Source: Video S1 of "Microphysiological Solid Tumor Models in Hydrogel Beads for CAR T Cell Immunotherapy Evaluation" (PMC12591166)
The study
The authors grow human tumour spheroids inside soft, transparent PEGDA hydrogel beads (about 0.55 mm wide) and add human T cells. The spheroids mix PC3-PSCA prostate cancer cells with HT1080 fibrosarcoma cells expressing human FAP, 10:1. UniCAR T cells are directed to PSCA and/or FAP by added target modules (TMs); wild-type T cells are a control.

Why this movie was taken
It belongs to the T cell tracking experiments. One bead, cultured for 7 days, was placed in a well of an uncoated slide and T cells were added in medium. T cells could be on the slide surface, in the gel or on spheroids. Single panel, optical microscope, greyscale, no fluorescent marker shown; one image every 30 s for about 1 h. The printed clock runs from 1.3 s to 1 h 1 min 31 s. Scale bar 100 µm. Neither caption nor frames say which T cells or TMs were used, so the condition is unsure.

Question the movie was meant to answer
How do the T cells move and how are they distributed relative to the bead and its spheroids during the first hour?

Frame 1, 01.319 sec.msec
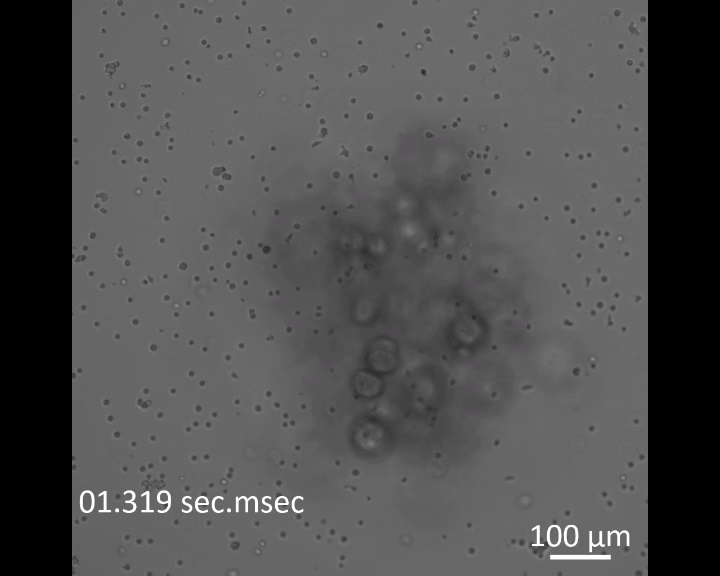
Two human cell populations have just been brought together: tumour spheroids enclosed in a PEGDA bead, and T cells settled around it. After 7 days of culture, the tumour cells form compact, rounded colonies about 40-70 µm across. A few are sharp and many blurred, so they sit at different depths through the bead, whose own edge barely shows because the gel is so transparent. PC3-PSCA and HT1080-FAP cells cannot be told apart here.

The small cells, roughly 8-10 µm, are presumably mostly T cells. Most are round and single, spread fairly evenly over the slide, with a few clumps and some irregular or elongated cells that may already be polarised for crawling. Many also overlie the bead's shadow, but in this projection they could lie beneath it, on its surface or inside it; no gathering around spheroids is evident.

T cells typically crawl by actin-driven protrusion and pause when they engage a target. UniCAR T cells need a target module to bridge their receptor to PSCA or FAP, while wild-type cells lack that receptor; which are present is unknown. The coming hour tests whether they move, and whether the gel or tumour biases where they go. Killing usually takes longer.

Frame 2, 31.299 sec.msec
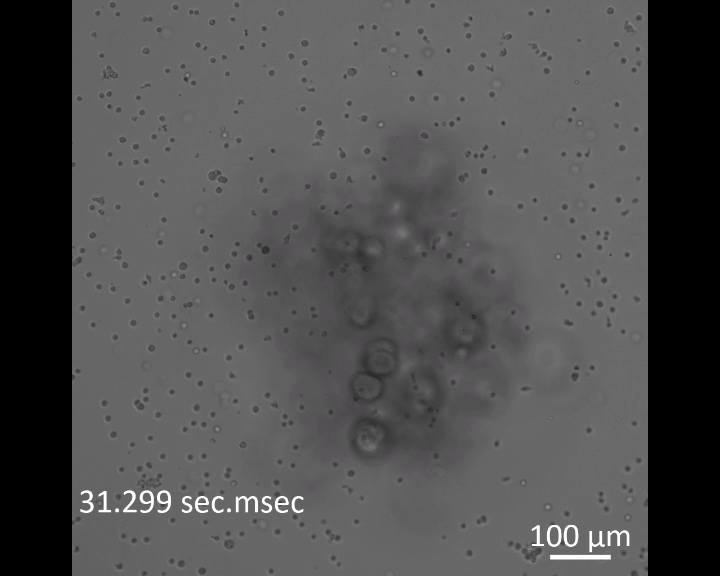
The T cells are mostly being carried, not crawling. Neighbouring cells shift together, barely at all on one flank of the bead but by about 7-13 µm in the same direction along the far edge of the field. T cells typically crawl around 5-15 µm/min, so the larger steps in 30 s, shared by round cells and clumps, point to fluid flow from the recent addition. Elongated cells keep much the same outline. The earlier note called the cells settled; many are, but blurred, ring-like cells come and go between the two frames and are probably still sinking through the medium.

The bead also moves, probably tilting or rolling slightly: its spheroids keep their shape and order, but some shift over 10 µm while the sharp ones barely move. Most small cells overlying it do not follow those spheroids, suggesting that many lie on the slide beneath the gel rather than inside it. Nothing yet indicates attraction or tumour engagement.

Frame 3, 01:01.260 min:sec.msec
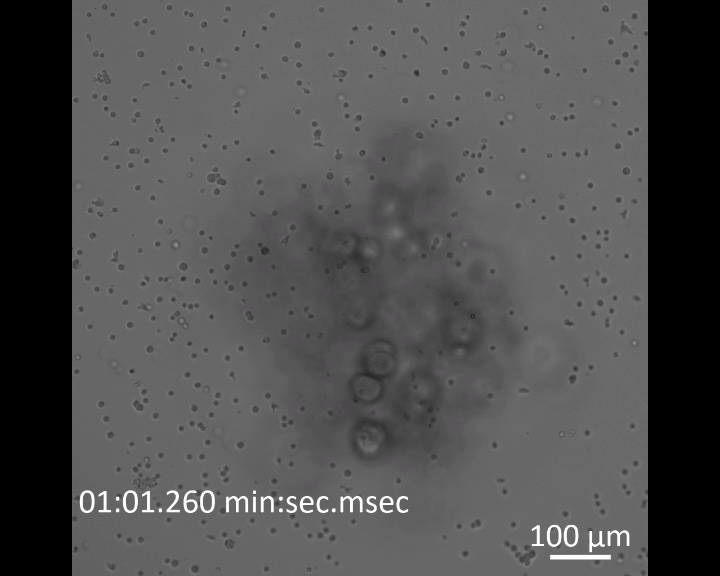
Flow is still carrying the T cells, and the bead seems to shelter those nearest it. Clumps and round cells beyond two opposite ends of the bead shift together by about 7-12 µm, while those level with its middle, on both flanks, move only 2-3 µm. The bead probably blocks and slows the medium there, although firmer attachment to the slide could contribute.

The rolling idea gains support: blurred spheroids, presumably higher in the gel, move about 10 µm the same way as the drifting cells, whereas the sharp ones near the slide barely move. Dark cells overlying the bead stay nearly in place, again fitting a layer beneath it.

New ring-like cells appear on one flank, probably still sinking. Elongated cells near the bead keep their outlines, and no gathering at spheroids is seen, so positions still reflect settling and flow more than crawling.

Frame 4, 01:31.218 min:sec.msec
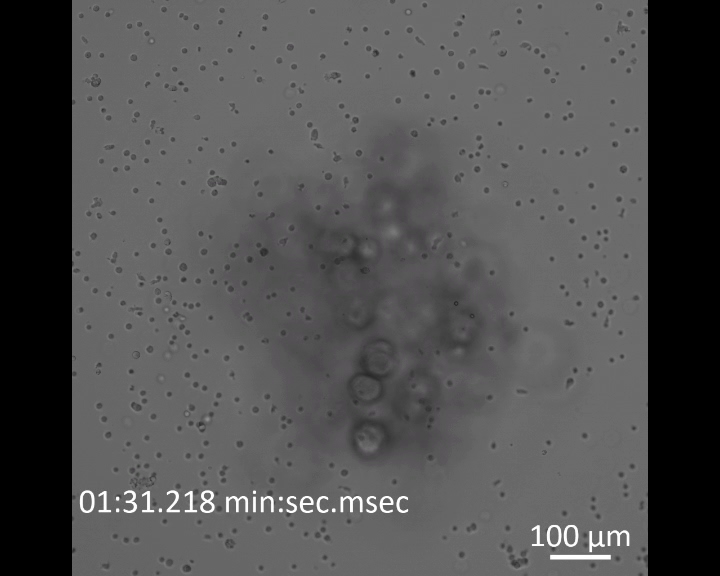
Sedimentation is now visible in individual cells. On one flank of the bead, a ring-like cell present 30 s ago appears as a dark, sharp cell at almost the same place, and a ring-like pair has probably done the same after drifting about 10 µm. This supports the earlier guess that the rings are cells still above the slide. Fresh rings and irregular cells or fragments appear beside them, so this flank is still receiving material from the medium.

Flow continues unevenly: cells and clumps beyond one end of the bead shift together by about 10 µm, while many beside its middle barely move. The blurred spheroids shift only about 5 µm, so the bead's roll or tilt may be slowing.

A two-lobed cell group beyond the opposite flank now looks longer and narrower, but turning in the flow could explain this without crawling. Cells overlying the bead hold their places, and none visibly gather at spheroids, so settling and flow still dominate.

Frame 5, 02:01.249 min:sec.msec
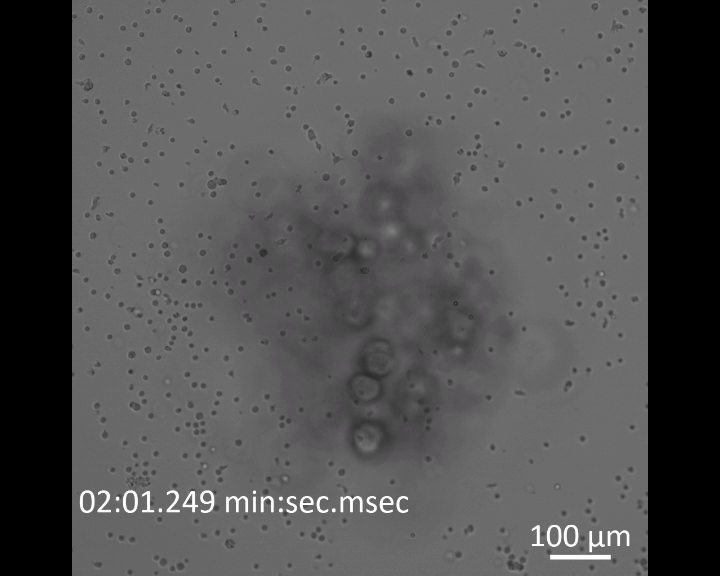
Cells are still raining out of the medium, and landing alone is making the small groups on one flank of the bead. Beside a patch where two blurred or ring-like cells and a bright-centred pair lay 30 s ago, about four dark round cells now sit nearly touching, with a larger one next to them. Close by, two faint rings have probably become dark cells at the end of a short chain, and a large translucent cell has darkened almost in place. This crowding forms too fast, and among cells too round, to suggest crawling or clustering around tumour antigen. Fresh rings on the opposite flank show that arrival is not confined to one side.

Flow persists unevenly, carrying cells beyond both ends of the bead about 8 µm together but those along its two flanks only 2-3 µm. The blurred spheroids shift just 2-5 µm, supporting the idea that the bead is coming to rest. Cells overlying it largely hold position, with no gathering at spheroids.

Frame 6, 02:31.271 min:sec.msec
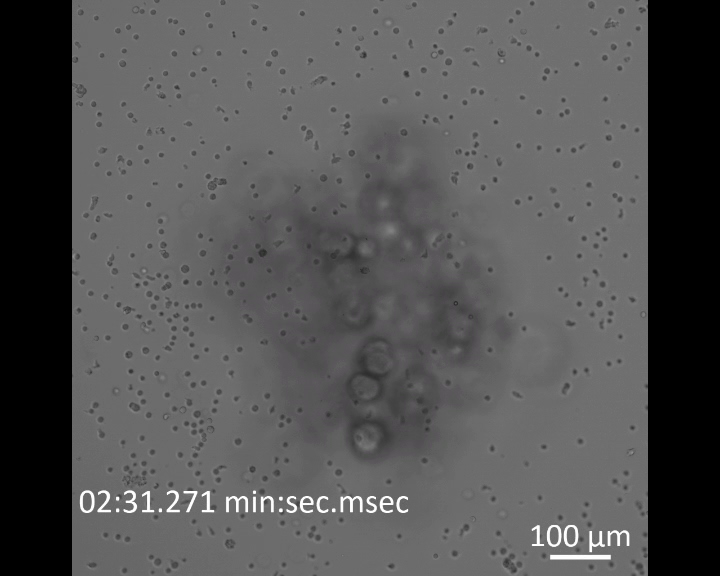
Sedimentation is still building cell groups on one flank of the bead. The five neighbouring cells and their larger companion seen there 30 s ago hold their arrangement, while small dark bodies have filled the gap to a cell below, making a short chain. At least four newly visible outlined, translucent cells or bodies lie around them, probably still coming down. Nearby, a bright-centred pair has become two separate dark cells, and an irregular clump has darkened as it reached the slide's focal plane.

Flow still carries cells and clumps beyond both ends of the bead about 8-12 µm. On the crowded flank, some cells shift a few micrometres toward the bead and others away, which fits uneven flow better than attraction to tumour.

A compact irregular cell between that group and the bead now looks spindle-shaped almost in place. It may be polarising, but it could simply have turned. The blurred spheroids shift only about 3 µm, so the bead is nearly at rest, without visible T cell gathering at spheroids.

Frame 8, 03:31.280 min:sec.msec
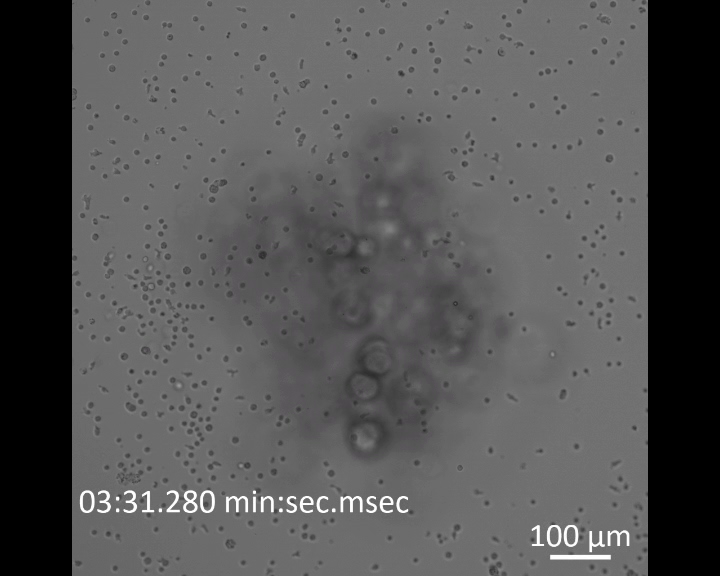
Sedimentation remains the main way T cells reach new positions, and some cells already on the slide now begin to polarise. On the crowded flank of the bead, the outlined cells seen a minute ago turned into sharp, dark cells within the first 30 s, one of them large, and the group then held its arrangement. This confirms they were still coming down. Fresh bright-centred or ringed cells now lie over a second patch on that flank.

Beyond one end of the bead, a compact cell with a short tail stretches into a rod within the minute, and several bodies near it bend, lengthen or shorten, while round neighbours keep their outlines. That fits T cells forming a front and a trailing uropod; turning could explain a single change, less easily so many. Other elongated bodies may have arrived already polarised, or be fragments.

Clumps and round cells beyond the bead's two ends still drift together, roughly 15-20 µm over the minute, whereas spheroids shift only a few micrometres. No gathering at tumour is evident.

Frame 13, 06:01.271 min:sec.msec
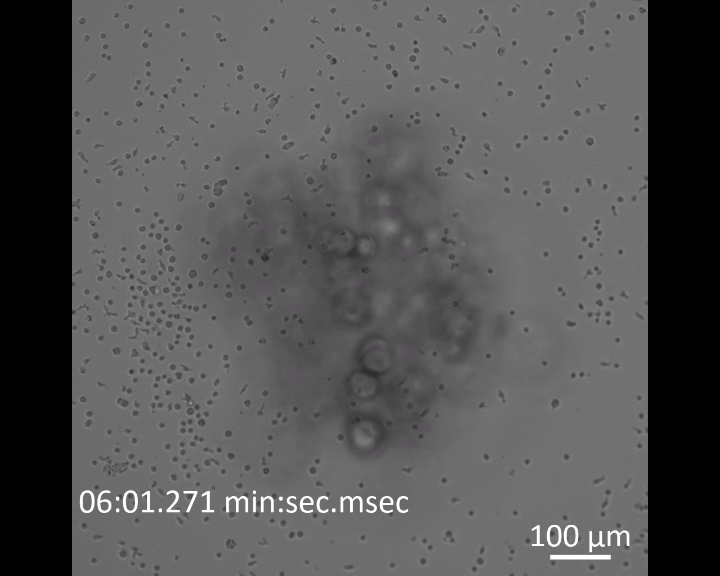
T cells are now polarising on the slide while more keep landing. Elongated or tailed bodies rise from about 17% to 22% of the small cells in focus. Beyond one end of the bead, a rod-shaped cell shortens to a compact body and then puts out a forked front within these 2.5 min, as others bend into hooks. A rigid fragment turning over would not do that, so active protrusion is the better reading. Polarised cells stray from round neighbours at about 4 µm/min, roughly twice the scatter among round cells, which suggests slow crawling superimposed on drift.

The crowd on one flank grows almost entirely by landing: ringed, bright-centred cells give way to dark ones inside it, and hardly any net cells cross its edge. Some larger cells there shift toward the bead while the nearby granular clump drifts away, so common attraction to tumour is unlikely.

Flow still moves round cells and clumps roughly 30-50 µm beyond the bead, while two large round cells stay fixed, probably attached. Spheroids keep their outlines, without T cell gathering.

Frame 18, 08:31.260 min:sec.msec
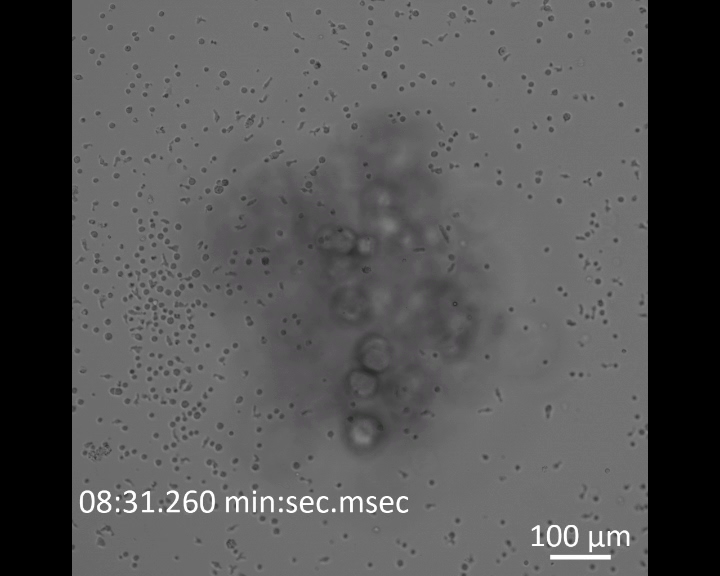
Two kinds of movement now overlap: a slow current carries every loose T cell, and polarised cells also crawl. Round cells and clumps move 25-50 µm past the bead's ends over these 2.5 min, and the granular clump slides by about 40 µm, so drift sets most positions. About a quarter of the cells are now elongated, hooked or forked. Roughly half of these depart from nearby round cells by more than 4 µm/min, compared with a fifth of the round cells, and their outlines keep changing. Their departures show no consistent direction toward the bead, so this looks like exploratory crawling rather than chemotaxis.

The bead is also an obstacle, and the crowd lies on its sheltered, downstream side. Cells rounding one end curve in toward it while those at the other run nearly straight past. Ringed cells are scarcer, so settling is tapering off.

Many cells beneath the bead's middle and the two attached large cells barely move. A cell beside the lowest sharp spheroid drifts about 15 µm away, and spheroids hold their outlines, so stable tumour engagement is not evident.

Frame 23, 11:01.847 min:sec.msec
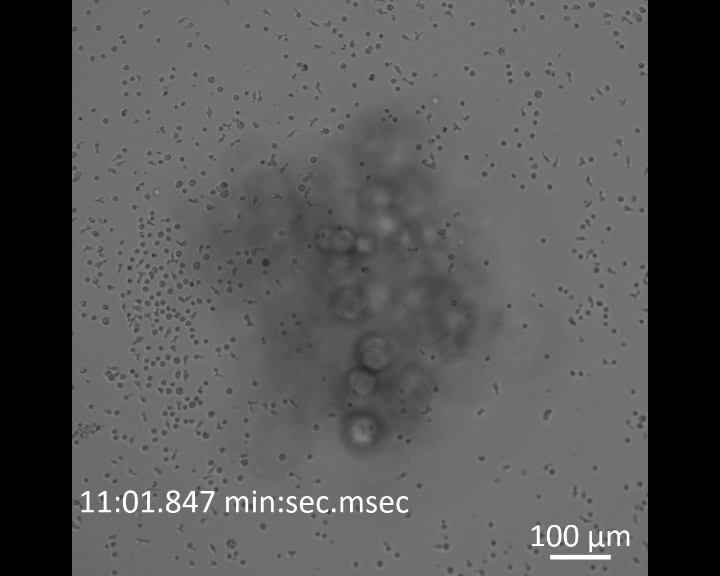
The slow current still moves most T cells at about 10-20 µm/min beyond the bead, slower than in the first minute, while polarised cells add their own weaker movement. That drift overlaps typical crawling speeds, so comparison with neighbours is what separates the two. Elongated cells, now about 27% of those in focus against 11% at the start, leave nearby round cells at about 3 µm/min, half again their scatter, and bend, fork and round up repeatedly. In other work polarised T cells with a leading edge and uropod migrate while round ones do not [PMC7028084]. Here the departures have no net direction toward or away from the bead.

Within the crowd, the upper part largely keeps its position while the lower group shifts about 20 µm away from the bead. Its cells lie close but mostly stay separate, so crowding has not become the tight clustering that activated T cells often form through LFA-1. Only scattered rings remain.

The cell beside the lowest sharp spheroid drifts a further 20-25 µm away, so it was not stably engaged. Sharp spheroids and the attached large cells hardly move; blurred spheroids shift a few micrometres.

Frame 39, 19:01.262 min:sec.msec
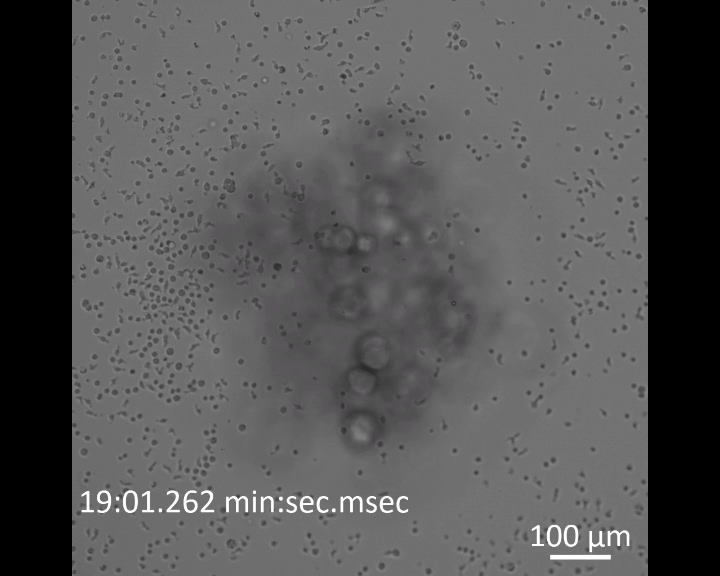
T cells are now crawling widely, while landing and slow drift still feed the crowd. More than a quarter of the cells are polarised, and single cells on the flank opposite the crowd change from round to rod to forked and back within a few minutes, beside round cells that keep their shape. Nearly half of the polarised cells leave their round neighbours by more than 4 µm/min, compared with about one in eight round cells. They do so sideways to the current as well as along it, and without bias toward the bead, so looseness alone is a poor explanation.

The crowd packs more tightly, about equally by cells appearing within it and by drift across its edge, and its cells remain mostly separate. Roughly ten round and elongated cells lie over the bead's near flank. A large dark round cell there creeps about 20 µm further inward, probably drifting beneath the gel since it stays round. A tight group of larger cells travels about 120 µm along the crowd's outer side.

Cells beneath the bead's middle stay put, as do two round cells at the rim of the sharp spheroid pair; in such still fluid this does not show binding.

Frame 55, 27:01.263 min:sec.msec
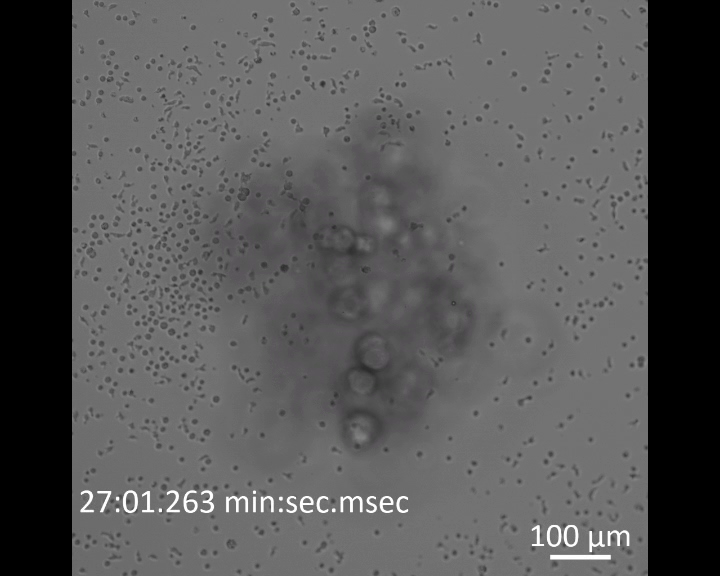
Drift is slowing but still sets most T cell positions, and polarised cells keep crawling within it. Speed falls off toward the bead, as expected where gel and slide slow the fluid: a lone round cell below the crowd moves steadily about 60 µm (8 µm/min), while another beside the bead moves only about 30 µm. The tight group along the crowd's outer side continues about 85 µm, roughly 11 µm/min compared with 15 before. Against this, elongated cells still stray from round neighbours at about 4 µm/min, twice the scatter among round cells, and go on switching between compact, rod-like and forked outlines. No net bias toward the bead appears.

The crowd thickens toward one end, with more cells appearing inside it than drifting across its edge, and they stay mostly separate. At the near flank, the large dark cell creeps only about 12 µm further inward, and about ten cells now overlie one end of the bead.

Cells beneath the bead's middle and the attached large cell hold position, and two round cells remain at the rim of the sharp spheroid pair. Spheroids keep their outlines, without accumulation or visible damage.

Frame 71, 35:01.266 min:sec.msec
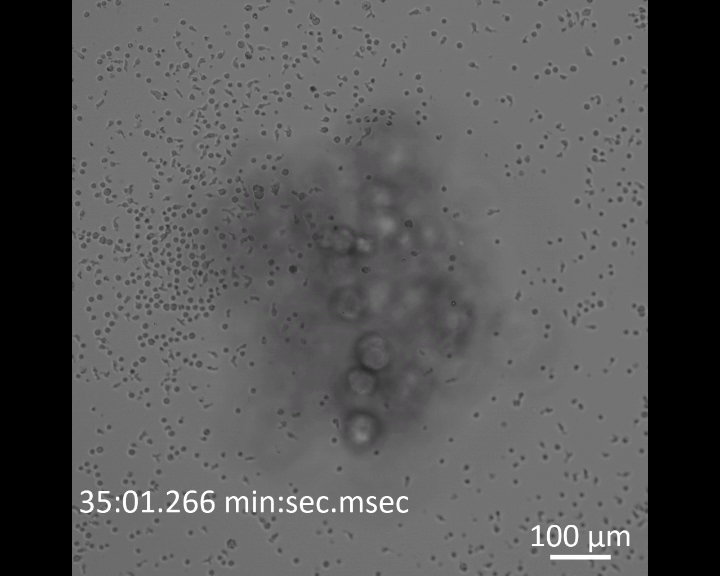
T cells in the bead's shelter drift slowly as a sheet, and polarised ones now crawl visibly through it. Arrival from the medium has essentially stopped, since the number of cells in focus barely changes. The crowd slides along the bead's flank at 3-4 µm/min, and its lower group moves about 30-35 µm the same way. Cells on the opposite flank drift in a similar direction, so a shared slow stream explains this better than recirculation behind the bead.

At this low drift, crawlers stand out. Within the crowd, one polarised cell passes its round neighbours at about 9 µm/min, well within known T cell speeds. Almost half of the elongated cells depart from round neighbours by more than 4 µm/min, without heading consistently toward tumour.

More cells overlie the near flank. A pair of larger cells there moves about 25 µm inward, and the large dark cell about 14 µm at an even pace, more like passive transport.

Cells beneath the bead's middle stay fixed, as do two round cells at the rim of the sharp spheroid pair. Spheroids keep their outlines, without accumulation or visible damage.

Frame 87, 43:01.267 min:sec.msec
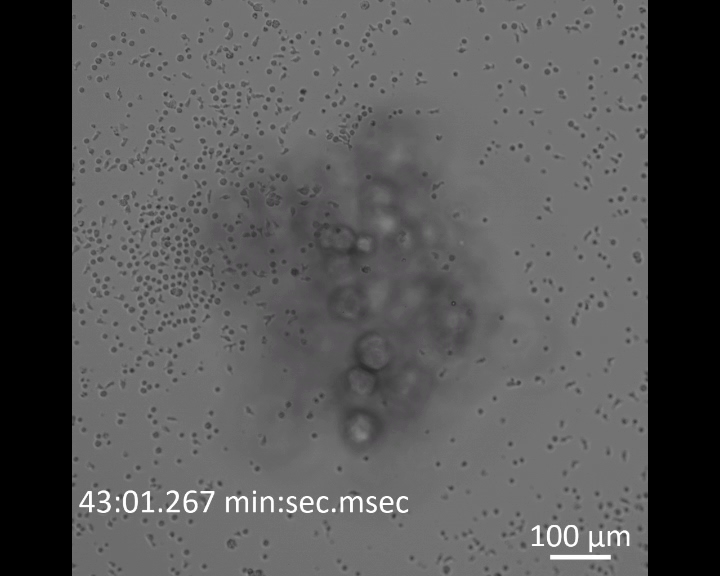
Larger cells now reach the rim of a tumour spheroid. A larger pair beneath the near flank moves about 20-25 µm further inward and, by about 39 min, overlaps the edge of the sharp spheroid pair, where two round cells already lay; it is still there at 43 min. The slow, steady approach resembles its earlier drift, and in projection these cells may lie below the spheroid, so contact is apparent and binding unproven.

Just beyond that rim, a polarised cell that keeps bending and re-extending travels about 24 µm in 4 min (6 µm/min), past a dark round cell that hardly moves. This is clear crawling, and it passes the tumour rather than heading into it. Across the field, elongated cells still leave round neighbours at about 4 µm/min.

The slow stream along the flank packs the crowd further. A large round cell in the lower group travels about 45-50 µm toward it (roughly 6 µm/min), while a tight clump near its lower edge moves only about 25 µm, so trailing cells catch up. The large dark cell almost stops, moving about 6 µm. Spheroids show no visible damage.

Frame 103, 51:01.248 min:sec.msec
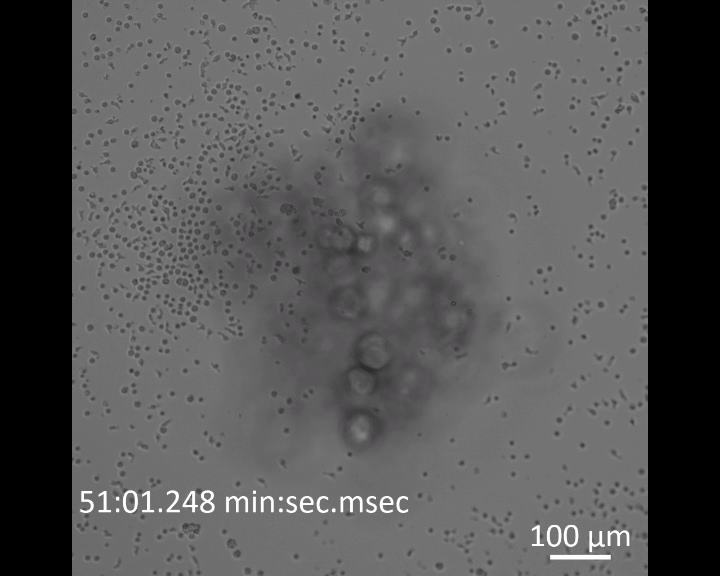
Contact with the spheroid rim proves temporary for some larger cells. The group at the edge of the sharp spheroid pair gathers with the round cells that had long lain there, slides along the rim, and by 51 min lies just off it, so these cells were not firmly held. Another larger pair beneath the near flank moves about 25-30 µm inward (roughly 4 µm/min), continuing its earlier drift. The large dark cell has nearly stopped, perhaps attached or in still fluid.

The polarised cell near that spheroid keeps crawling, about 46 µm in 6 min (7-8 µm/min), passing beside the tumour with a changing, forked outline. Polarised cells in general still depart from round neighbours twice as much as round cells do, with no net direction toward the bead, so they appear to search rather than home.

The crowd's tight clump stays together but moves only about 15 µm. Trailing cells fill its lower edge, where round and elongated cells pass through the same place in succession. Farther from the bead, a granular clump drifts in past the fixed large cell, so the outer current persists. Cells beside the lowest sharp spheroid do not accumulate, and spheroids keep their outlines.

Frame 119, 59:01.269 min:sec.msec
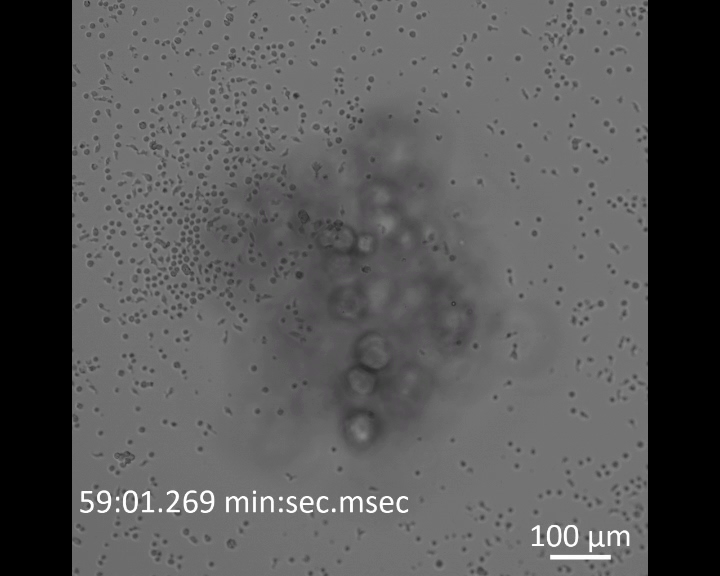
A polarised T cell, as its shape and size suggest, now crawls onto tumour. With a broad front and thin trailing tail, it approaches the sharp spheroid pair at about 7 µm/min while two round cells beside its path barely move, then stretches along the inner edge of the rim from about 56 min and is still there at 59 min. Flow cannot explain a neighbour moving alone. It may lie beneath the spheroid, so neither entry nor binding is shown, and most other crawlers do not head toward the bead.

By about 55 min the larger cells just off the same spheroid have moved some 20 µm back onto its rim, in a small cluster. Ahead of the larger pair still moving inward (about 28 µm, 3-4 µm/min), they stay near that spot for several minutes, which suggests, but does not prove, attachment.

The granular clump travels about 160 µm past the bead (20 µm/min) without breaking up, while the attached large cell beside its path stays fixed. The outer current therefore remains brisk, and slow flow is mainly in the bead's shelter.

The crowd persists as mostly separate cells. Spheroids keep their outlines, without visible killing.

